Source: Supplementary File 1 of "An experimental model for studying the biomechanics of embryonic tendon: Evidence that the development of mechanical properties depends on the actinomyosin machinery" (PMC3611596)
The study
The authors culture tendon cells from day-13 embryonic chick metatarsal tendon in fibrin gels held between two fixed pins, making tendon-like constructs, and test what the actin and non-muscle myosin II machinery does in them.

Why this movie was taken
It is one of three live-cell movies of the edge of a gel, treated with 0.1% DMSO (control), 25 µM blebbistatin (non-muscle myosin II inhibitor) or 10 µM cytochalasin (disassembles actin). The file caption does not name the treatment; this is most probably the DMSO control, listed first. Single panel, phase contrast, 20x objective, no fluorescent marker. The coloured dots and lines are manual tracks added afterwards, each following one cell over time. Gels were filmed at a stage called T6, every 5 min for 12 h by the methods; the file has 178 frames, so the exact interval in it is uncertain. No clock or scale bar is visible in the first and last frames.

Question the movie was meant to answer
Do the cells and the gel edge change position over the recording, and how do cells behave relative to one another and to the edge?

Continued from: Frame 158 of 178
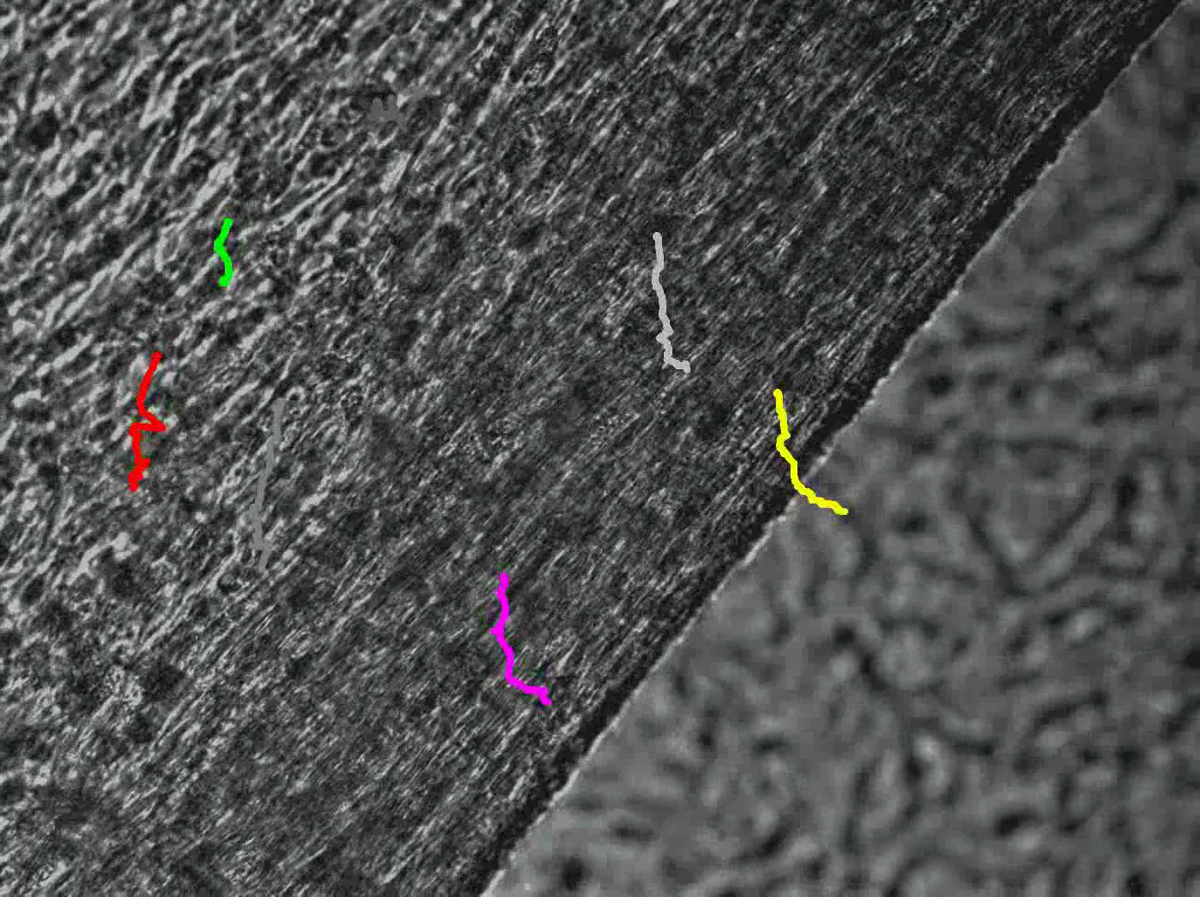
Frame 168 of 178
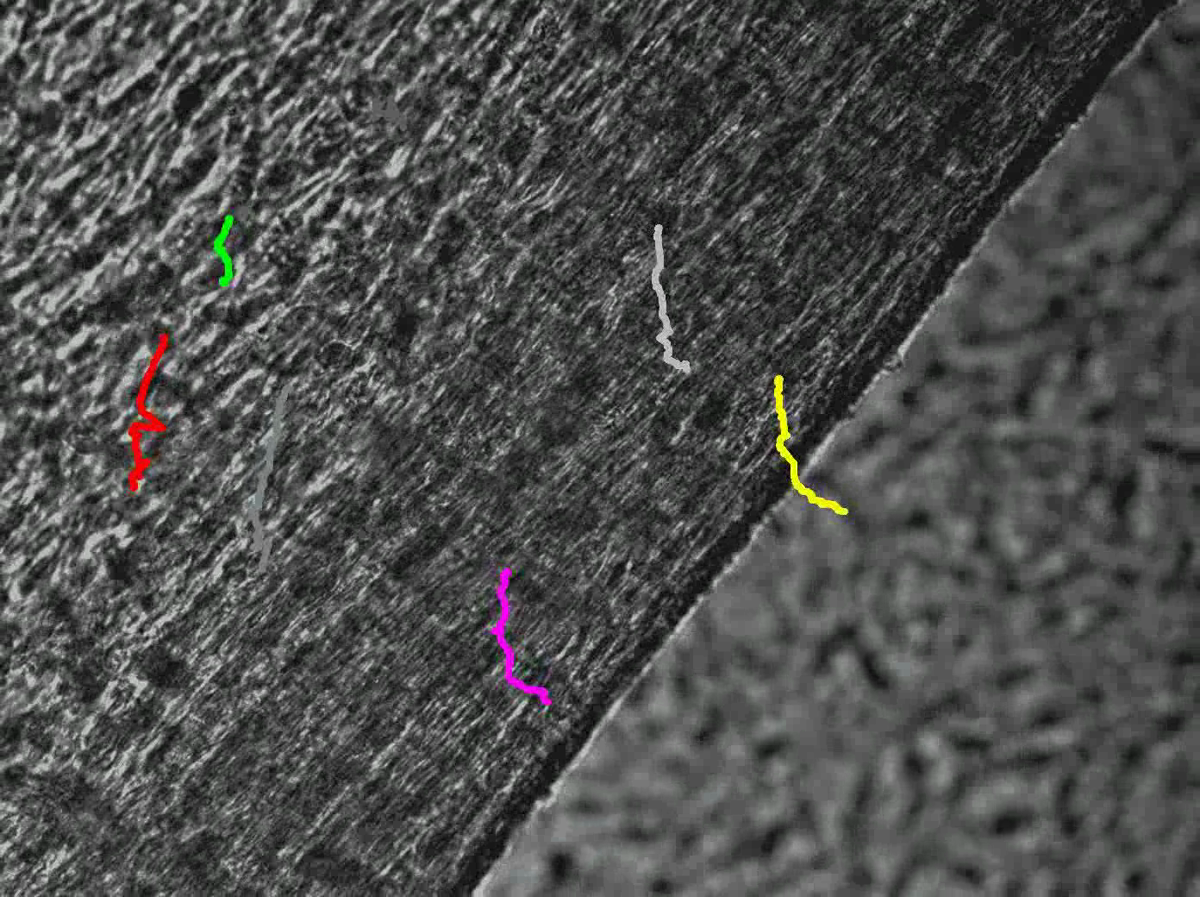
The construct is still narrowing slowly, but its largest movement is now deep in the tissue and runs along the fibres. The inner layers slide toward the upper pin clearly further than the border does, and the deepest tissue slides with them. Inward movement behaves the opposite way, greatest at the border and fading to almost nothing in the deepest tissue. Compaction and lengthwise sliding are therefore separate: the first adds up toward the free margin, the second shears the interior past a stiffer or better-anchored border.

Two marked interior cells creep furthest, on this heading, and the deepest marked cell moves less. Unmarked tissue around them covers most of the same distance, so being carried is the simpler explanation, with crawling as a possible addition. Nearer the border, the outermost marked cell moves obliquely and the deeper border cell less.

The margin draws back and stays straight, apart from a tiny projection appearing late, probably another brief protrusion or loose strand. This suggests that tension persists along the edge. Cells on the dish blur and rearrange, making them a weaker check against drift here, though movement that differs with depth still argues against it.

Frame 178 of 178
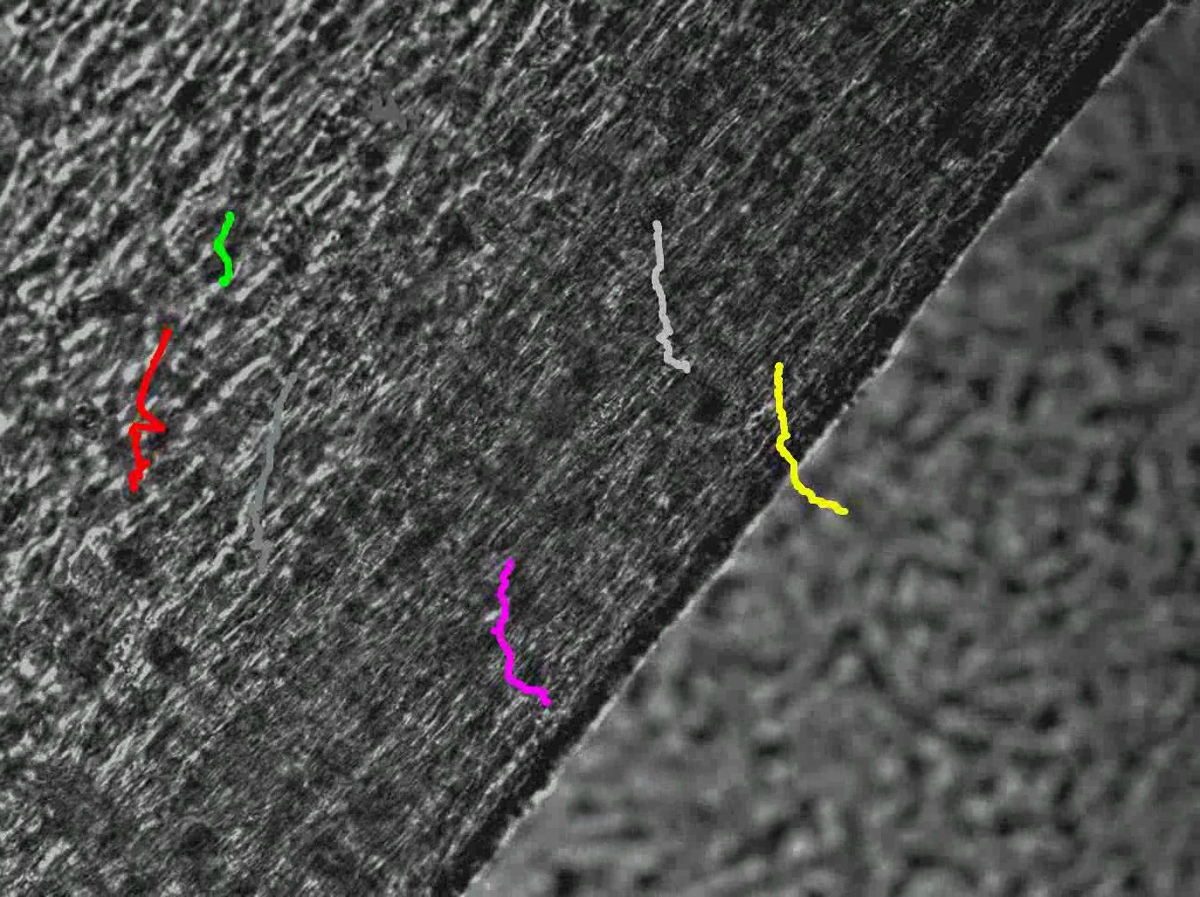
The construct is still narrowing as the recording ends, a little more slowly than in its fastest phase. The margin draws back along a straight line, and the tiny projection is no longer apparent. Border tissue moves mainly inward and inner tissue mainly along the fibres, while the deepest moves little. One marked interior cell again moves farthest lengthwise and its two marked neighbours barely shift. A few dark bodies become clearer in the tissue, either rounded cells or a change of focus.

Over the whole film, the outermost cell's starting point now lies outside the tissue, and inward displacement falls with depth, in marked cells and in the unmarked tissue between them. This is cumulative compaction, with the outermost and deepest marked cells roughly a sixth closer across the fibres. Lengthwise travel is greatest in the intermediate and inner layers, less at the border and least in the deepest tissue, so layers have slid past one another. The border cells' totals match the tissue around them; two marked interior cells, at least one of them rounded, went perhaps a third to a half further lengthwise than theirs, the only hint of independent movement. Collective transport, probably by actomyosin pulling through shared matrix, explains most of the film; showing that myosin II drives it needs the inhibitor films.

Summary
Embryonic tendon fibroblasts pull on the matrix they share. In such constructs this actomyosin tension, resisted lengthwise by two pins, aligns the tissue and narrows it across its width. Frame numbers give only approximate times, because the interval was between 4 and 5 min.

At the start, aligned cells and matrix were dense near the margin and looser inside, with long processes crossing gaps. Within the first four frames the whole tissue jumped inward together, probably by settling; the interior then slid partly back while the border held. Narrowing was slow to about frame 45, roughly twice as fast between frames 62 and 93 (4–8 h), and about a third slower than that by frame 178 (12–15 h), without a clear plateau. From about frame 74 the tissue also slid along the fibres toward the upper pin. The deepest layers joined this slide only after about frame 110.

Total inward movement fell with depth, bringing the outermost and deepest marked cells about a sixth closer across the fibres. The interior looked denser by the end, but lost focus exaggerates this.

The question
Both the cells and the gel edge change position. Comparing frames 1, 74, 110, 143 and 178 shows this clearly: the margin retreats throughout, and the outermost marked cell keeps nearly the same distance from it, so border cells move with the edge. Unmarked cells and matrix at one depth also move together smoothly, and deeper layers move inward progressively less, as expected if a contracting matrix carries its cells. The small jumps in the tracks come mainly from marking.

Independent movement of cells is weakly supported. The border cells' totals match the tissue around them. Two interior cells exceed theirs lengthwise by perhaps a third to a half, but at least one is a rounded cell, not a spindle-shaped crawler, and one track contains an abrupt, probably false jump. Only one margin is in view, so some sideways displacement of the whole construct may be included.

In the paper's other two films, cells hardly move over 69 frames, whereas this margin crosses about 3% of the field in as many. That favours this being the DMSO control and the others the inhibitor films, but the files name no treatment, so dependence on myosin II or actin is not shown here.

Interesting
1. Layers slide past one another along the fibres: intermediate and inner tissue travels furthest, the border less and the deepest tissue least. A large granular cell beside the deepest marked cell hardly moved lengthwise until about frame 118, then travelled with its layer and caught up by the end. Whole-field drift cannot explain this. I am confident of the slip but not of its cause; beads in the matrix, tracked alongside labelled nuclei, would separate carried from crawling cells.

2. The movement turns from mainly inward to oblique between about frames 74 and 93, in most of the tissue and not only in the tracks. Unequal contraction along the construct, or one end yielding, could do this. My confidence in the mechanism is low. Filming several sites between the pins, with fixed marks on the dish, would test it.

3. A dark band develops along the margin, narrow at frame 74 and wider by frame 178. It could be a compacted sheath or a thickening, rounding edge, but focus change could produce it, so confidence is low. Confocal stacks of actin and matrix, or cross-sections over time, would decide.

